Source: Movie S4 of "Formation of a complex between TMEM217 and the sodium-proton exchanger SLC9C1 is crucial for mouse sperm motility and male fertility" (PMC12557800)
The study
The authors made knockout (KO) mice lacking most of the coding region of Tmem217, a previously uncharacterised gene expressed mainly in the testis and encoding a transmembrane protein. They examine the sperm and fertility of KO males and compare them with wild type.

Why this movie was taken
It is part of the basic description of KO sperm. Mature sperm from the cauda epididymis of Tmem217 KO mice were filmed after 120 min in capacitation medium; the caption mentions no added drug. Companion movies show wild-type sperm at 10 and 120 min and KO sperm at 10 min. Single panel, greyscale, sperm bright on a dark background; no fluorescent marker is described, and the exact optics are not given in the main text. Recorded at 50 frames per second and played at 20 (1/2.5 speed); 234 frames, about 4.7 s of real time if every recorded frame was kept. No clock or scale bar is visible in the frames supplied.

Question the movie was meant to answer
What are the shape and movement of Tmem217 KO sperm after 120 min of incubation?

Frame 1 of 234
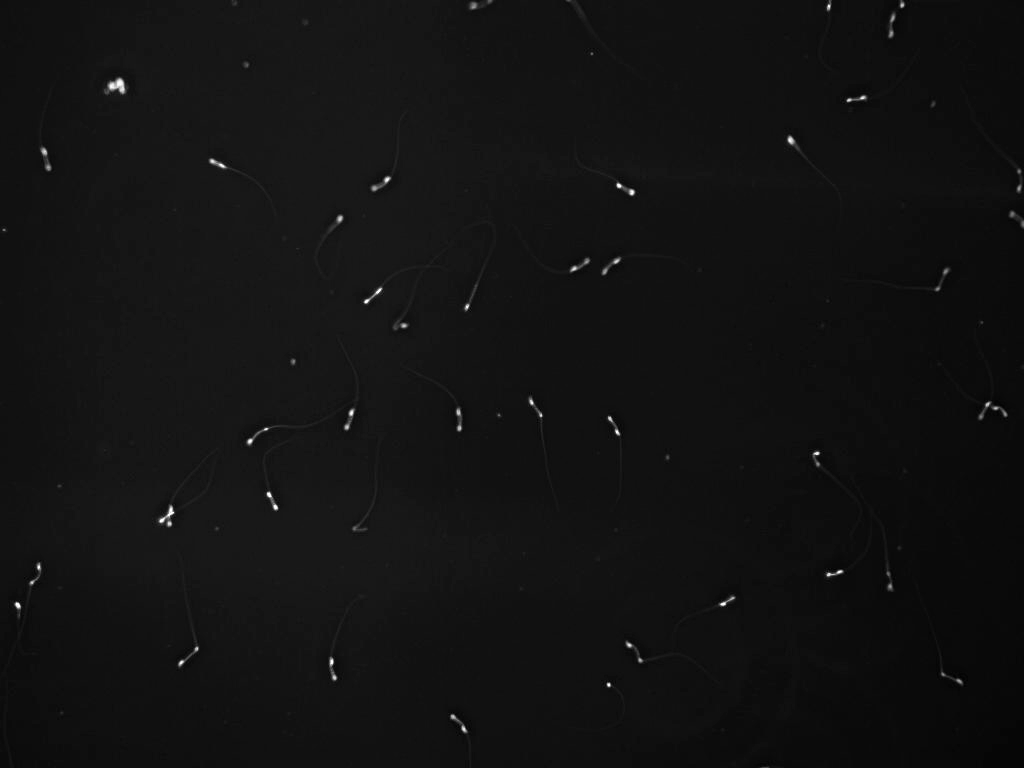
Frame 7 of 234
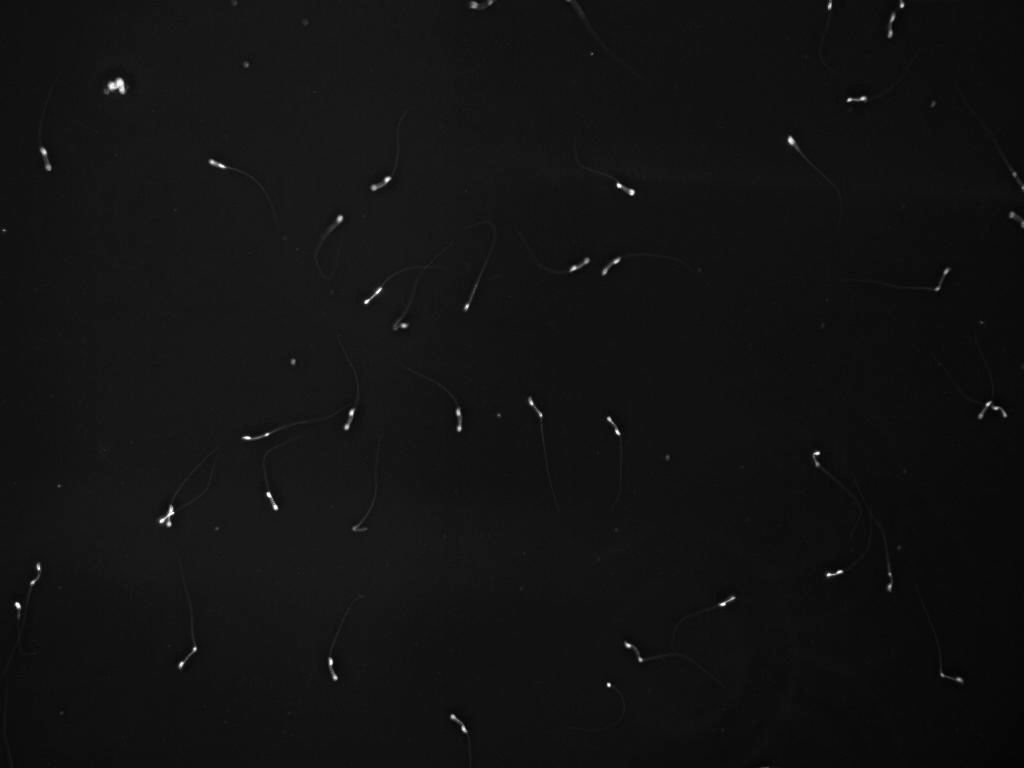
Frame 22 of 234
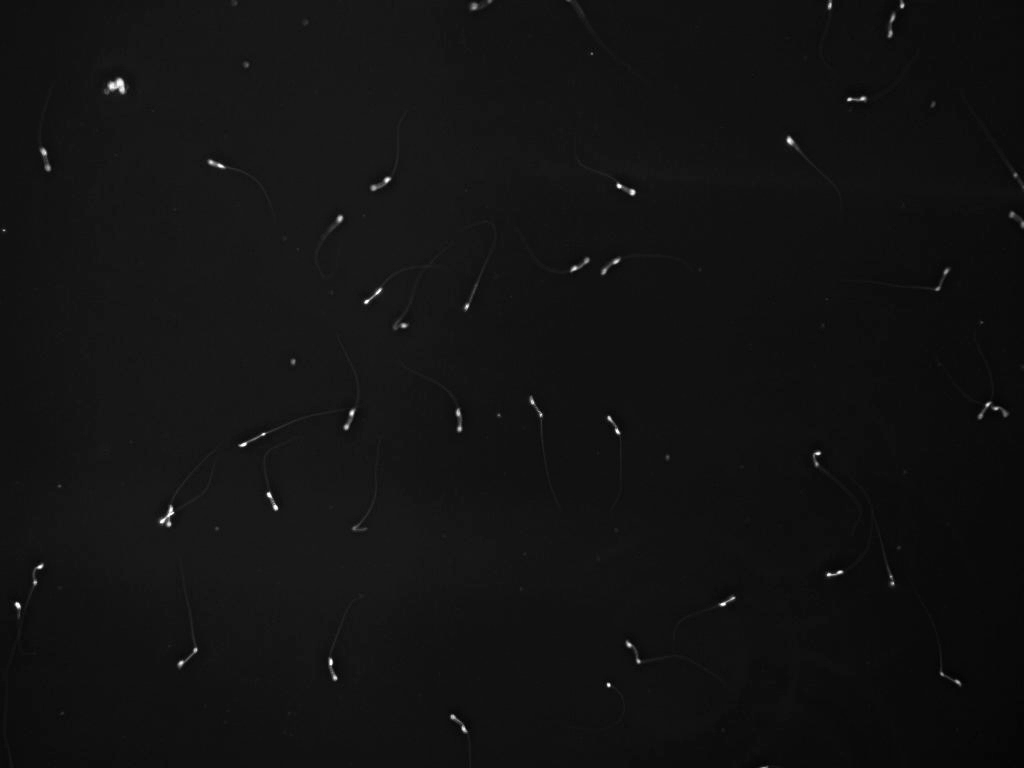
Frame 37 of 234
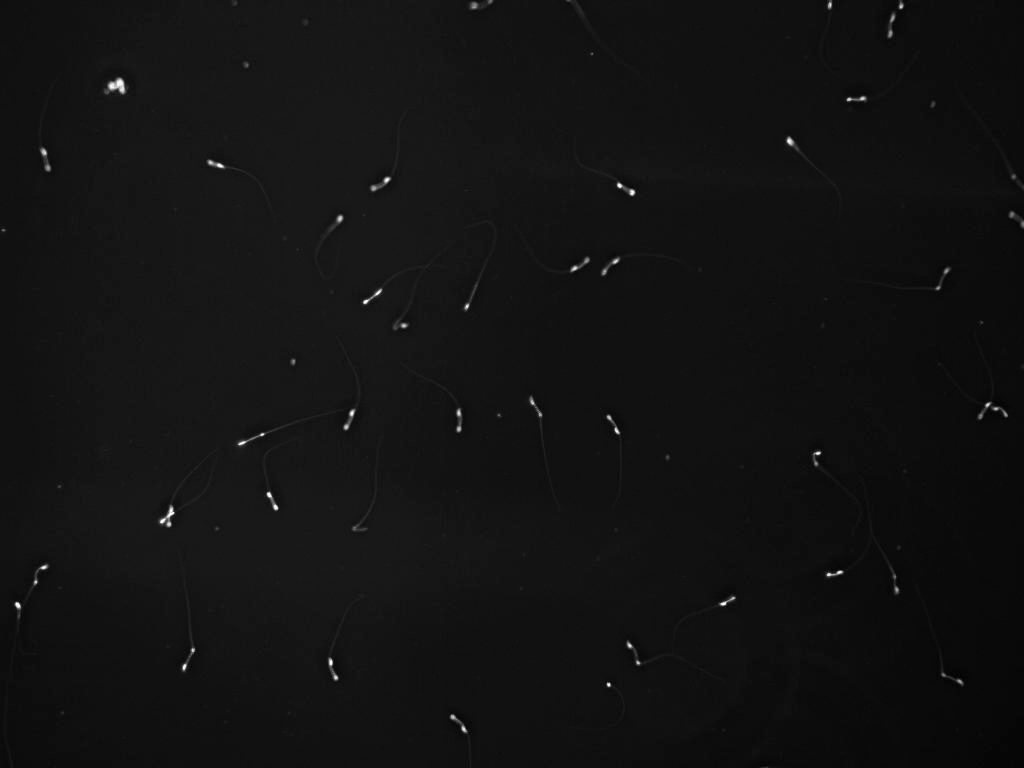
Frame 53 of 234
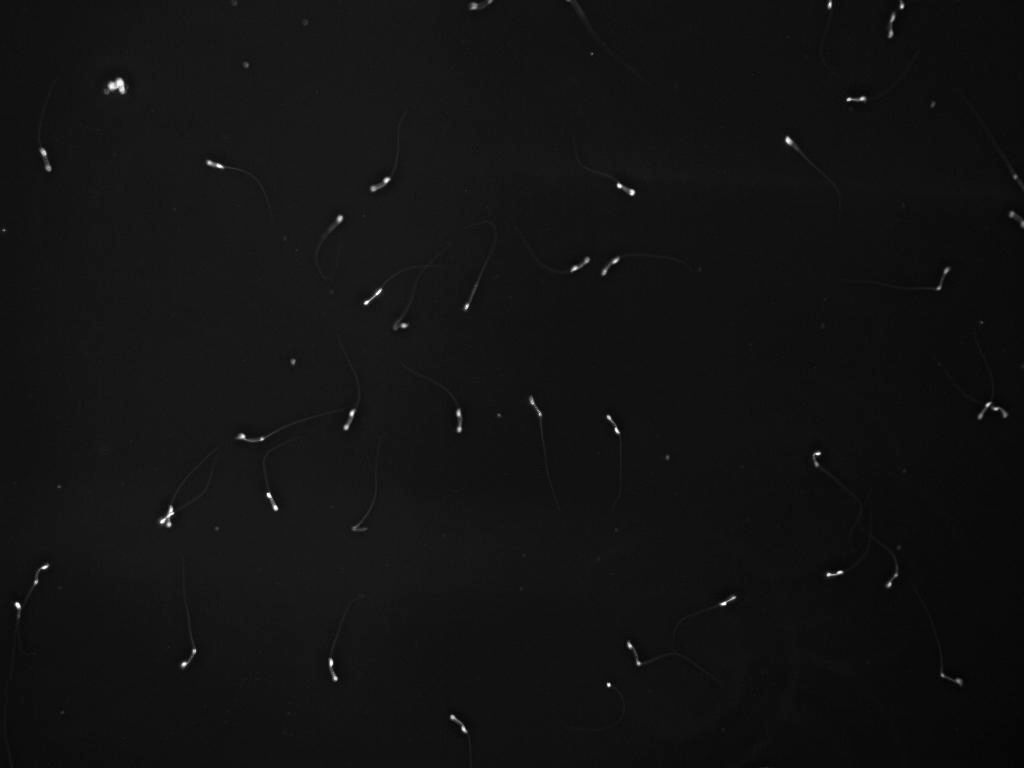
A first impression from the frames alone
Regular change of hooking side, with straight pauses at each change, looks like a one-sided beater rolling. Frames: hooks fall on one side (about 1-34), then the other (53-74), back (93-115), other (134-146), back (167-187), other (200-220). The sampled straight, quiet shapes cluster between these groups, near frames 37-40, 80-87, 120, 154-160, 189-194 and 227-234, so side changes are about 0.7-0.9 s apart. The junction creeps forward fairly steadily, including through the apparent pauses. At frame 127, near one change, the head and junction look dimmer and broader. Inference: a sperm that keeps an asymmetric beat and rolls once per roughly 1.5 s would show this, because its bends point toward or away from the viewer at each pause. The notes' dynein bouts and rests could then be viewing geometry. The remaining defect would be less about starting and stopping, and the tail could not be firmly stuck. Small opposite bends (214-216) show that the beat is biased, not strictly one-sided.

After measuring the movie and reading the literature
Mutant sperm's side-switching beat is slow body rolling
In one weakly moving Tmem217-knockout mouse sperm that seems to kick to one side, pause, then kick to the other, the outline of the head flips with each change, which shows that this cell is slowly rolling (about once per 1.5 s) while beating mainly to one side of its own body.

What could not be tested comes first. No wild-type roll count was possible at 50 frames per second, none of the five other movies gave a usable repeat, and a second cell in this movie failed the decisive test (7 of 14, chance). The finding therefore concerns one cell.

A mouse sperm head is flat and asymmetric, and the flagellum beats roughly in the plane of that flat head (established knowledge). A cell that rolls half a turn shows a mirrored head and a mirrored bend together, and at the quarter turn shows a thin head with bends pointing at the viewer. A cell that merely changes its favoured side keeps the same head outline.

In the left-centre Tmem217-knockout sperm, hooks come in runs, all on one side and then all on the other (34 of 34 in each phase), with a full cycle of about 1.5 s. The head outline mirrors itself in step. The bend does not cause this: the head keeps its phase through near-straight frames (r=0.87, n=108) and in 10 of 10 brief bends the wrong way. The head is narrowest at 6 of 6 side changes, with no overlap with the intervals between them. At 3 of 6 changes, and in 0 of 55 straight frames elsewhere, the midpiece shortens with little sideways bow, as expected if it is still beating along the line of sight. Rolling is shown in this cell; the one-sided beat and the hidden beats are inferred.

Several measurements weaken parts of the account. Three changes show no hidden beat. Head brightness does not change. The cell truly rests at frames 177-183 and 226-231, and one 12-frame gap falls face-on. The first phase starts near frame 9, frame 127 is motion blur, and advance is uneven. So geometry explains the side changes and part of the quiet, while bouts and rests remain real.

The paper reports only percent motile, velocities and tail shape. Babcock and colleagues already described rolling mouse sperm with alternating cheek views, straight shapes at each change, and sparse rolling with several beats per orientation. What is left as new is small: one sperm from a knockout with low population cAMP rolls about once per dozen beats. Work on demembranated sperm lists cAMP among the requirements for rolling, so counting rolls in many knockout and wild-type cells at higher frame rate would be worthwhile. The main use of the result is as a caution: side changes, and some pauses, in flat movies of such sperm can be viewing geometry.

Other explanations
(1) Planar beat that switches its favoured side without rolling: predicts constant head asymmetry and width; contradicted at 10 of 10 opposite bends and 6 of 6 changes. About 3%.
(2) Head asymmetry produced by the bent neck: predicts zero in straight frames and reversal in opposite bends; neither seen in this cell. It is not excluded for the second cell (7 of 14). About 2% for the main cell.
(3) Motion blur widening the head: affects single frames (127, 220) and may add to the width difference, but cannot reverse a signed asymmetry in still frames (18-22 v 148-150).
(4) Start-stop beating: true rests exist (177-183, 226-231). At changes 117, 155 and 231 no hidden beat was found, so rest may account for the quiet there. About 40% that rest contributes substantially to the pauses; it does not explain the head flip.
(5) Tail restrained by the neighbouring sperm it overlaps, with elastic twist: not excluded; it would make the roll oscillating and partly passive.

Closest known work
PMC4354980 (opened; Babcock 2014), nearest: mouse sperm alternate left- and right-cheek views by rolling, so an asymmetric beat yields side-alternating hooks with a linear shape at each change; usually tied to the beat, but Fig. 4F shows sparse rolling with several beats per orientation, and abortive rolls. Same: nearly every element here. Differs: not this mutant, faster free swimming; they report a brighter head at changes, which I did not find. Left as new: one low-cAMP-background knockout cell that rolls about once per dozen beats.
PMC6023239 (keyword passages): holography of mouse sperm with large out-of-plane flagellar waves; its abstract reports alternating-chirality rolling.
PMC9502204 (keyword passages): in detergent-extracted mouse sperm, rolling needs balanced ATP/Mg with cAMP and ADP.
PMC11855772 (keyword passages): sAC-null sperm immotile or twitching, recovered by cAMP; no rolling in passages found.
PMC8387022, PMC11809349 (abstracts only): rolling permits progressive swimming with an asymmetric beat.

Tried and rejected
First tracker lost the head-midpiece junction in some 15-20 frames; replaced. Second cell as a repeat: the smoothed coupling (r=0.82) looked supportive, but the opposite-bend test came out at chance, 7 of 14, so it is withdrawn as support. Head brightness as a roll marker: no difference. Frame 127 as a roll marker: motion blur. Frame-level p=6e-6 for head width replaced by per-change counts because frames are not independent. Steady creep: too noisy. Continuous v back-and-forth roll: six edge views, undecided. S3 swimmer: ends swapped, trace in a check not used. WT roll counts: failed. Third motile cell (x~190, y~660) carries a near-fixed kink that flips side within a few frames near 98-102, 151-154 and 180-185; seen by eye, head asymmetry not measured, so not counted.

